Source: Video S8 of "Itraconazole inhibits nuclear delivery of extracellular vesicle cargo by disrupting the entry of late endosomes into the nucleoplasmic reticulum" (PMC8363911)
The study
The authors ask how the cargo of extracellular vesicles taken up by a cell reaches its nucleus, and test whether the antifungal drug itraconazole (ICZ) or related compounds affect this. They focus on late endosomes and nuclear envelope invaginations, which make up the nucleoplasmic reticulum.

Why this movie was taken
It belongs to a live-imaging comparison of DMSO (control), 10 µM ICZ and 10 µM hydroxy-ICZ (H-ICZ, the main ICZ metabolite), each for 5 h. This file is probably H-ICZ, possibly DMSO. Human melanoma FEMX-I cells express VAP-A-GFP (green, an endoplasmic reticulum-associated membrane protein also used to mark nuclear envelope invaginations) and Rab7-RFP (red, late endosomes). Single panel; one confocal optical section (0.2 µm), one frame every 60 s for 10 min; clock at top left. Scale not given.

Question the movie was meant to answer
Where are Rab7 late endosomes relative to VAP-A membranes, including any nuclear envelope invaginations, and how do they behave over time under this treatment?

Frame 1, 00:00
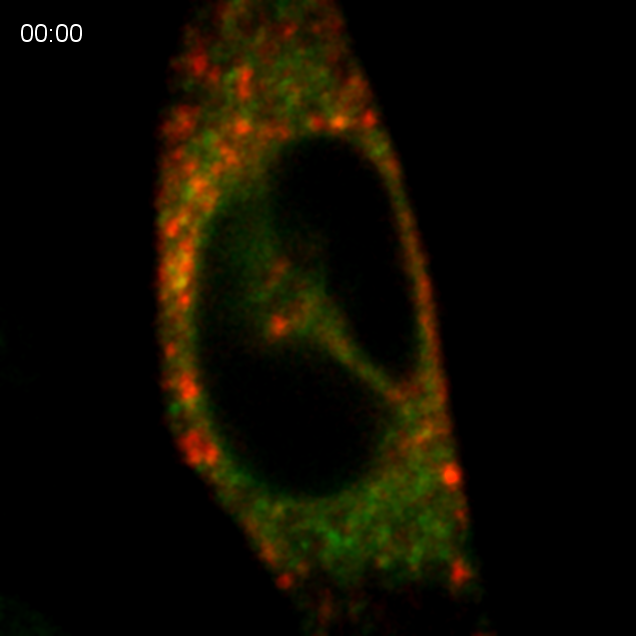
This melanoma cell keeps its endoplasmic reticulum (ER) continuous with the outer nuclear membrane, so VAP-A outlines the nucleus and any fold pushed into it. Such folds, when both nuclear membranes are drawn in, carry a core of cytoplasm that organelles can enter. In other work on melanoma cells, ORP3 links VAP-A to Rab7 late endosomes inside the folds, while ORP1L, which does this job on cytoplasmic ER, is absent there [PMC7563309]. The experiment asks whether that link lets endosomes carrying vesicle cargo lodge in the folds, and whether itraconazole-type drugs interfere. The cell has probably had about 5 h of hydroxy-itraconazole, which did not disrupt the complex in colon carcinoma cells [PMC10415338], though it could be a DMSO control.

At this moment the nucleus, dark because it excludes both markers, is deeply invaginated: a narrow VAP-A stalk enters from one side and widens into a haze that continues to the opposite flank, so the section shows two dark lobes. At least one distinct Rab7 late endosome, and a fainter one, sit in this inner region, with weak Rab7 signal along the stalk. Most endosomes crowd the cytoplasm along the opposite flank of the nucleus and near one nuclear pole, where some overlap VAP-A. Overlap at this resolution shows proximity, not tethering, and the hazy VAP-A may be envelope cut obliquely. Late endosomes therefore appear to reach the fold here; whether they stay is still open.

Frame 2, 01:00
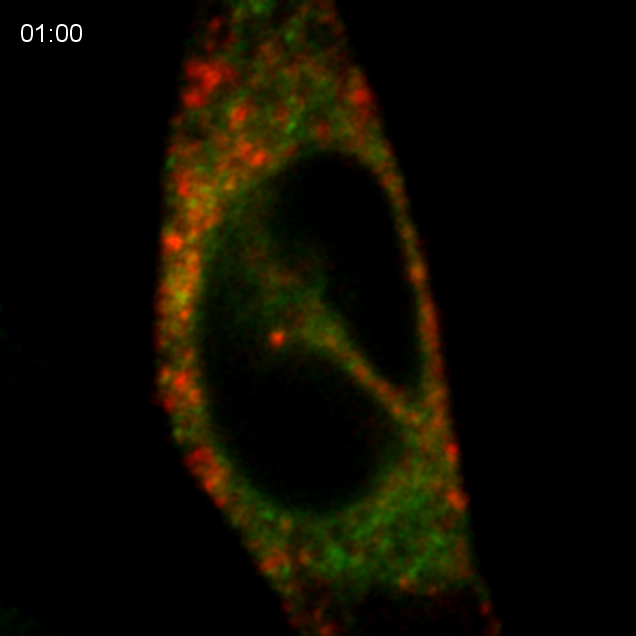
Rab7 signal enters or gathers in the fold's stalk over this minute: it rises by about half along the channel, as a row of small patches, while VAP-A there does not change. A focus shift should have changed both, so late endosomes have more probably moved into this part of the channel, or into the section within it; the direction is not visible. The most distinct Rab7 late endosome probably stays at the inner end. A single compact spot keeps its place relative to the nucleus, which has moved toward the lower cell pole together with the stalk by about one spot diameter. By contrast, the endosomes at the upper nuclear pole rearrange: the row along the envelope is gone, and a cluster now sits farther out near the cell edge. Turnover this fast suggests motor-driven transport along microtubules, perhaps with movement through the section.

The inner endosome could be held by VAP-A–ORP3–Rab7 tethering or simply by the narrow space. It lies just beyond the brightest VAP-A, with weaker VAP-A haze still beside it, so contact is possible but not resolved. The fainter inner endosome is no longer distinct.

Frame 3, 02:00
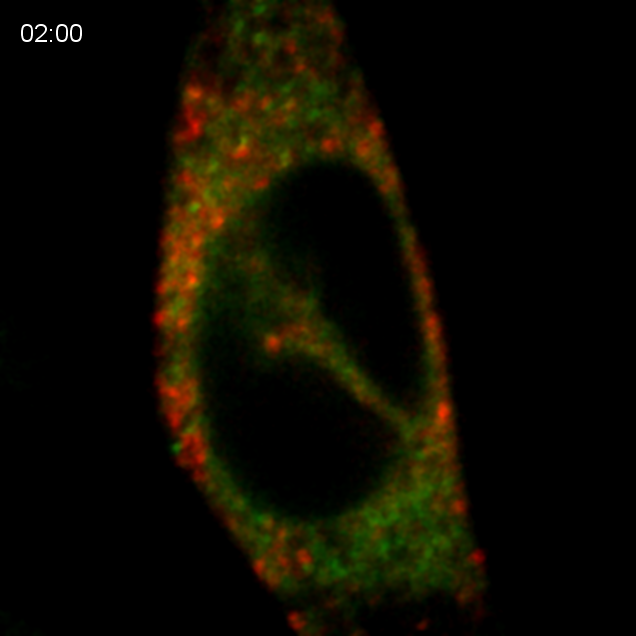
The fold keeps its late endosome for another minute, while the Rab7 patches in the stalk are transient. The Rab7 spot has shifted about as far as the nucleus and stalk, so it is probably the same endosome, held at the inner end. Rab7 along the stalk has fallen back by about a third with VAP-A unchanged, as expected if endosomes left the channel or the section rather than if the whole fold went out of focus.

At the inner end, a short arm of Rab7 now joins the spot to the stalk, over VAP-A that is only slightly stronger than a minute ago. Endosomes may have moved inward, or an elongated part of this one may have come into view. This brings Rab7 and VAP-A into closer overlap, though it still does not show a VAP-A–ORP3–Rab7 tether. Outside, the endosome cluster at the cell edge near the upper nuclear pole has broken up and thinned, so cytoplasmic endosomes continue to redistribute while the one in the fold stays.

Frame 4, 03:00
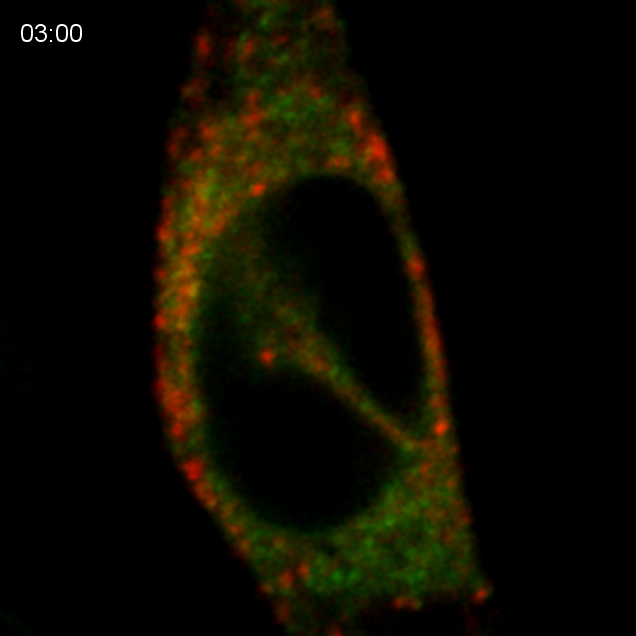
The fold keeps its late endosome for a third minute, but its Rab7 link to the stalk does not last. The Rab7 spot stays at the inner end, and probably the same endosome, while the Rab7 arm has faded; VAP-A beside the spot has weakened only a little. A contact made and lost, endosomes leaving the section or a small focus change could explain this, so the arm is weak evidence for stable VAP-A–ORP3–Rab7 tethering; confinement alone could hold the endosome.

The nucleus, fold and several Rab7 spots outside shift the same way, so moving with the nucleus does not itself show attachment. The ER moves too: the border of the VAP-A-rich cytoplasm below the nucleus has advanced since 00:00 into the VAP-A-poor end of the cell. Spots at the envelope near the upper pole and beside the fold's mouth also seem to persist, so staying put is not unique to the fold. Farther out, one peripheral cluster near that pole has thinned and Rab7 has gathered on the opposite flank, as expected if motors keep redistributing less confined endosomes. No spot can be followed into the stalk.

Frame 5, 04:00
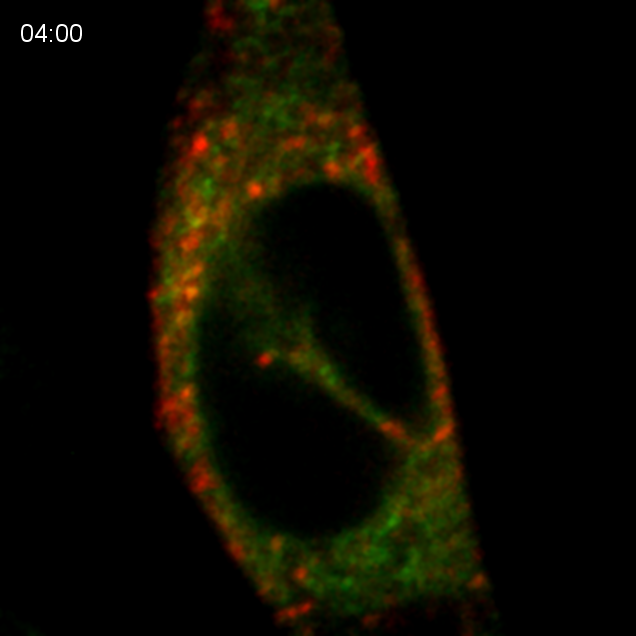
A late endosome now appears inside the outer part of the fold, more compact and brighter than the small patches that lined the stalk at 01:00. An elongated Rab7 structure lies along the stalk just inside its mouth, where a minute ago there was only weak, even signal. Its alignment with the stalk suggests an endosome, or two close together, confined in the narrow cytoplasmic channel, perhaps moving along it. The Rab7 spot at the mouth is still present, so that endosome did not obviously move in. Entry from the cytoplasm, outward movement from deeper in the fold, or drift into the section all remain possible, and the hazy central VAP-A has dimmed, so the fold may be cut slightly differently.

The inner endosome probably stays for a fourth minute. Little Rab7 now lies between it and the stalk, but VAP-A still borders it on that side and above, so proximity continues without establishing a tether. At the upper pole, the envelope-side spot persists while a bright Rab7 spot appears nearer the cell edge, consistent with continuing endosome traffic.

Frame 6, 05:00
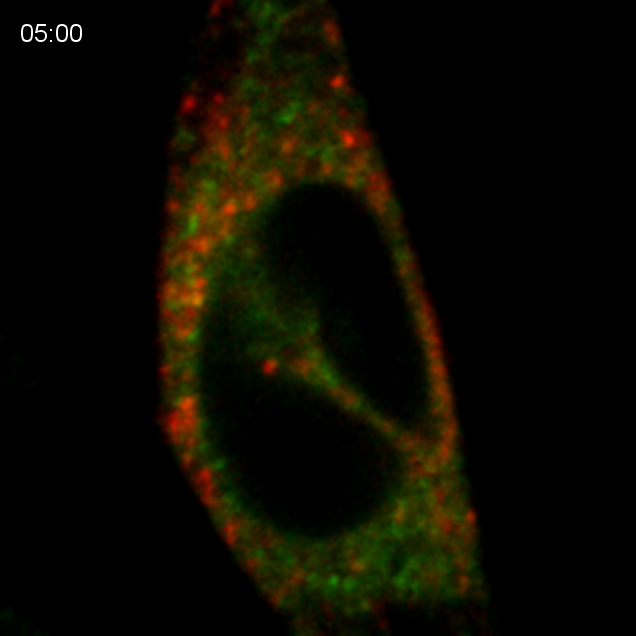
The fold keeps its inner late endosome for a fifth minute, but the one in its outer part proves transient. The elongated Rab7 structure just inside the mouth is gone, leaving weaker, diffuse Rab7 along the stalk and around the mouth, where the distinct spot has also blurred. The endosome may have left, moved deeper or dropped out of the section; nothing shows which. Being in the narrow channel is therefore not enough to keep an endosome visible there for a minute.

The nucleus pauses this minute, yet the inner spot and the stalk's inner end both shift slightly within it. The endosome therefore follows the fold as it flexes, and is probably the same one, held by confinement or a tether not resolved here. VAP-A still lies on its fold side. The central VAP-A haze has recovered, suggesting its dimming was a small focus or envelope change.

At the upper pole, the envelope-side spot I called persistent is no longer identifiable among several new ones, which makes the inner endosome's stability stand out more. Near one cell edge there, VAP-A is withdrawing and leaves two Rab7 spots in a nearly VAP-A-free strip.

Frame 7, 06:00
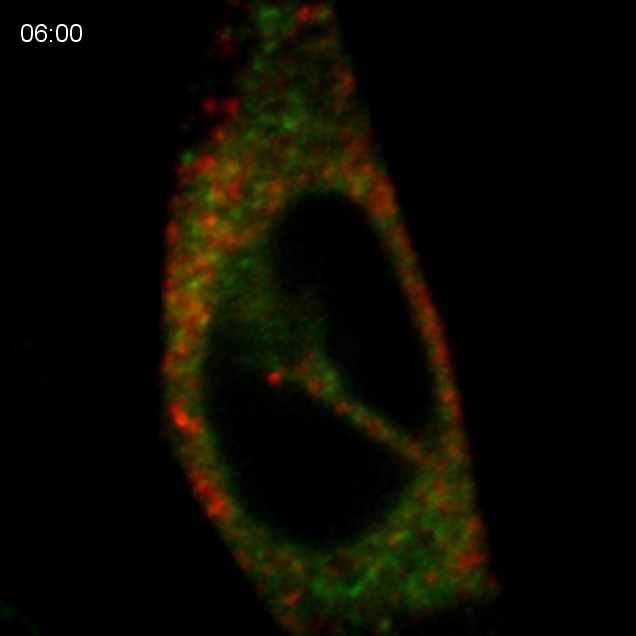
The fold keeps its inner late endosome for a sixth minute. The Rab7 spot and the stalk's inner end have moved with the nucleus by about the same amount, so this is probably still the same endosome. Little Rab7 bridges it to the stalk, and although VAP-A still borders its upper side, a VAP-A–ORP3–Rab7 tether remains unproven. The stalk now carries a few small Rab7 patches toward its inner end, which could be endosomes in the channel, but none can be matched to the one lost from its outer part.

The weak VAP-A haze still runs from the stalk's inner end to the cytoplasm on the opposite flank, as it has since 00:00. The fold may therefore belong to a broader groove or sloping envelope, and the endosome need not have entered through the stalk.

Outside, Rab7 spots along one cell edge near the upper pole are gone. At the opposite edge VAP-A has withdrawn further, to about a sixth of its cytoplasmic level, while a pair of Rab7 spots much like that of a minute ago remains. ER is leaving this edge as the nucleus moves away from it, and those endosomes are left with little ER around them. Clusters along the nuclear flank persist, so slow turnover is still not unique to the fold.

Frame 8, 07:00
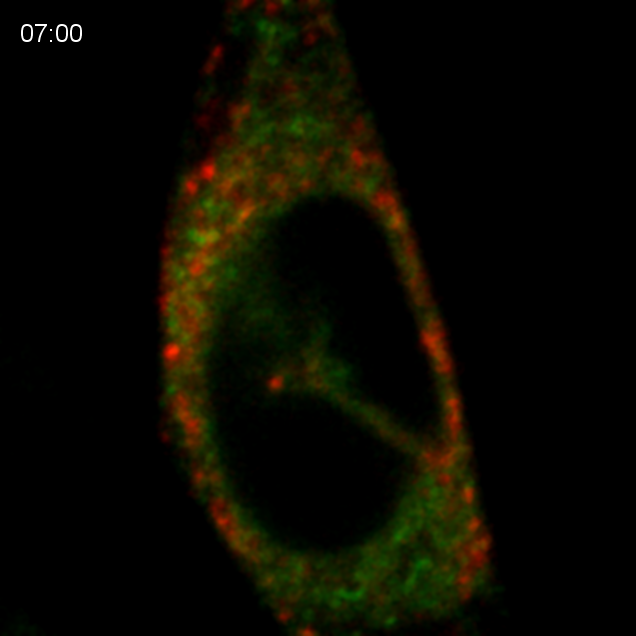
The fold keeps its inner late endosome for a seventh minute, while the small Rab7 patches I noted toward the stalk's inner end have faded. Rab7 along the stalk falls by nearly half and VAP-A by only about a sixth, more than the gradual bleaching of either marker, so endosomes have probably left that stretch. The central VAP-A haze has dimmed too, so a slight focus or envelope change probably contributes. The Rab7 spot survives that change, keeps its brightness relative to the cytoplasm and moves only a little with the nucleus, so it is probably still the same endosome. The faint signal between it and the stalk is about as weak as a minute ago and does not establish a VAP-A–ORP3–Rab7 tether.

Rab7 signal gathers at the fold's mouth, without a distinct spot visible inside the stalk, so entry is not shown. In the cytoplasm, endosomes still redistribute: the pair at the cell edge near the upper pole is no longer there, while compact spots appear farther along that edge. One-minute sampling cannot show whether they are the same endosomes.

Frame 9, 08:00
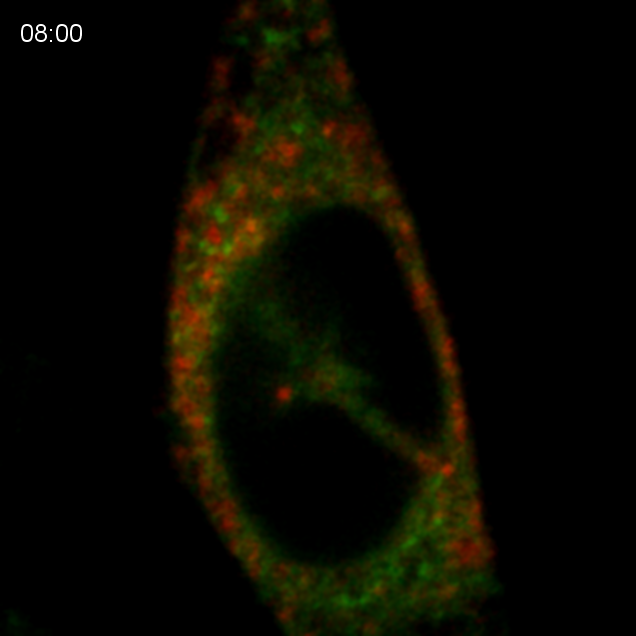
The fold keeps its inner late endosome for an eighth minute. The Rab7 spot, nucleus and stalk have shifted together, so it is probably the same endosome. The faint Rab7 between it and the stalk has dropped further, while VAP-A beside the spot is unchanged; the endosome holds its place whether or not Rab7 links it to the stalk, so confinement remains as likely as a VAP-A–ORP3–Rab7 tether.

At the fold's mouth, diffuse Rab7 has resolved into a compact spot and a patch extending just inside the stalk, much as at 04:00. The inner half of the channel now holds less than half the Rab7 of the cytoplasm, so apart from the resident endosome most Rab7 is at the entrance. Endosomes may be repeatedly visiting it, but none is seen travelling deeper, and refocusing could sharpen them.

The central VAP-A haze stays dim but still reaches toward the opposite flank, supporting a broader groove or sloping envelope. In the cytoplasm, the brightest edge spots are gone and Rab7 clusters appear above the upper pole, consistent with continued traffic, while mixed Rab7/VAP-A signal persists and broadens beside the nearby envelope.

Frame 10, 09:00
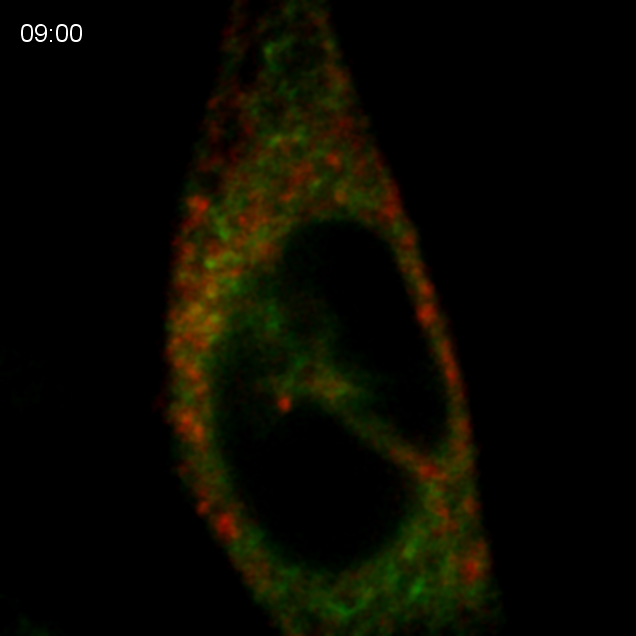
The fold keeps its inner late endosome for a ninth minute, and one in its outer part may now be lingering too. The inner Rab7 spot moves about as far as the nucleus, so it is probably the same endosome. VAP-A haze is again strong along its upper side, as it was at 05:00 and 06:00; the spot has stayed through its dimming and recovery, so a tether remains unproven.

At the mouth, the compact Rab7 spot is gone, while an elongated patch remains just inside the stalk, unlike the one that vanished after 04:00. Either this endosome stayed as its neighbour left, or the neighbour moved in and merged with it; one-minute sampling cannot tell.

The haze is stronger toward the opposite flank, further favouring a groove or sloping envelope over a simple tube. Rab7 clusters above the upper pole have dispersed, and the mixed patch beside that envelope, which I called persistent, has faded while mixed signal appears lower along the flank. Endosome traffic and slight refocusing could both contribute.

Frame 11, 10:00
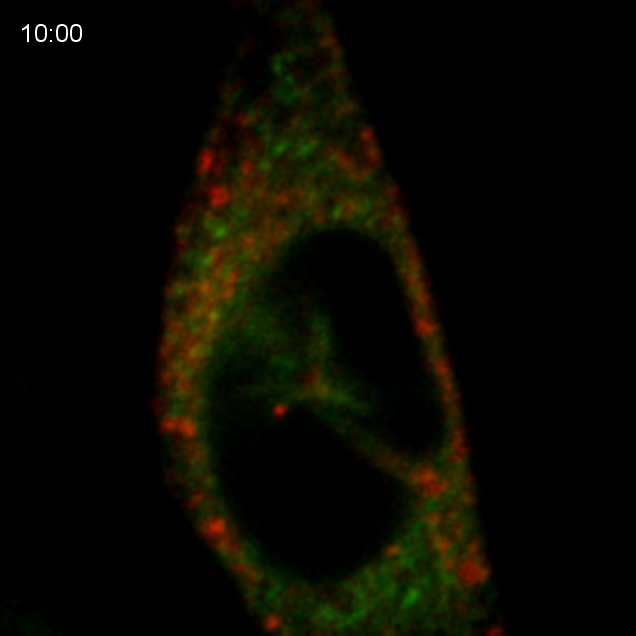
The fold keeps its inner late endosome to the end of the movie: the Rab7 spot again moves about as far as the nucleus, so one endosome has probably stayed there for ten minutes. Its brightness has fallen only as much as the bleaching cytoplasm, which also favours a single endosome. VAP-A lies along its upper side but is faint toward the stalk, so confinement still explains its stay as well as a VAP-A–ORP3–Rab7 tether.

VAP-A at the stalk's inner end now forks, with one arm running toward the upper pole and a Rab7 patch at the junction. This fits a branched or sheet-like fold cut at a slightly different level, rather than new membrane growth.

The Rab7 patch I suggested was lingering inside the stalk now looks like a cluster at the mouth, so that endosome probably did not go deeper. Near the upper pole, two bright spots lie along the cell edge as traffic continues. The nucleus has by now moved about a quarter of its length toward the lower cell pole, keeping its length and carrying the fold and endosome with it.

Late endosomes can thus occupy this fold, but entry was never seen, and one cell cannot reveal a drug effect.

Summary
This melanoma cell's ER is continuous with its outer nuclear membrane, so VAP-A marks both the nuclear surface and the fold that indents it. If the fold holds a cytoplasmic core, Rab7 late endosomes can occupy it, and a VAP-A bridge could retain them. Earlier work on folds in melanoma cells implicates ORP3 as the linker and finds ORP1L absent there [PMC7563309]; neither is labelled here.

From 00:00 to 10:00 the fold persists and crosses the nucleus as a stalk plus a hazier VAP-A band. One Rab7 endosome probably stays near the stalk's inner end: it strays by only about one endosome diameter along the nuclear axis, and its brightness falls only as the cytoplasm bleaches. VAP-A borders its fold side in every frame, while a Rab7 link to the stalk is clear only briefly (02:00), so tethering and confinement both remain possible. Other Rab7 signal in the stalk is transient: patches at 01:00 and 06:00, an elongated structure just inside the mouth at 04:00, and from 07:00 little in the inner stalk while Rab7 gathers at the mouth. Cytoplasmic endosomes rearrange within minutes, although flank clusters last longer. Meanwhile the nucleus and ER-rich cytoplasm advance toward the lower cell pole as VAP-A clears from one upper edge. The branched VAP-A at 10:00, with side extensions already visible at 05:00, 07:00 and 08:00, suggests a sheet-like or branched fold.

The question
The movie answers this partly. Rab7 late endosomes lie mostly in the cytoplasm, often overlapping VAP-A along the nuclear flanks. One also sits within the nuclear outline beside the fold's inner end in every frame (clear at 00:00, 03:00, 05:00, 08:00 and 10:00) and probably stays there. Others appear briefly in the stalk (01:00, 06:00) or at or just inside the mouth (04:00, 08:00, 09:00). None is seen travelling inward, and one-minute sampling of a single optical section cannot exclude entry. Contact is not resolved. Itraconazole is reported to keep late endosomes out of such folds [PMC12224920], whereas hydroxy-itraconazole did not disrupt the complex in colon carcinoma cells [PMC10415338]. A fold that still holds Rab7 fits either hydroxy-itraconazole or DMSO. A companion movie of a VAP-A/Rab7 cell, treatment unidentified, shows folds with almost no Rab7, but single cells cannot establish a drug effect.

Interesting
1. The nucleus moves steadily toward the lower cell pole, about a quarter of its length in ten minutes, without changing length. The VAP-A-rich cytoplasm below it advances into a VAP-A-poor end of the cell, while VAP-A at one upper edge falls to about a sixth of its cytoplasmic level by 06:00. This looks like the nucleus and ER moving together during migration or shape change. I am fairly sure of the movement, less of its cause; parts of neighbouring cells in view show much less net shift, so stage drift is unlikely to explain it all. Track nucleus, ER front and cell edge against fixed beads, then inhibit myosin II or dynein.

2. The inner endosome has VAP-A on one side only: close to cytoplasmic level in most frames toward the fold, but weak toward the lower nuclear lobe. It may press against a thin or unresolved wall of the fold, or lie at the edge of a sheet-like groove. I am fairly sure of the asymmetry, but not of its cause. Test with lamin labelling and correlative electron microscopy, then deplete ORP3 or VAP-A and measure residence time.

3. Rab7 repeatedly gathers at the fold's mouth (04:00, 07:00–10:00). At 08:00–10:00 it is about twice the cytoplasmic level there but under two-thirds of it in the inner half of the stalk. The narrow entrance or local microtubules may stall endosomes. Confidence is moderate for the pattern and low for the cause, because stalk VAP-A also dims late, so the inner stalk may be leaving the section. Test with fast volumetric imaging of labelled microtubules, before and after nocodazole.

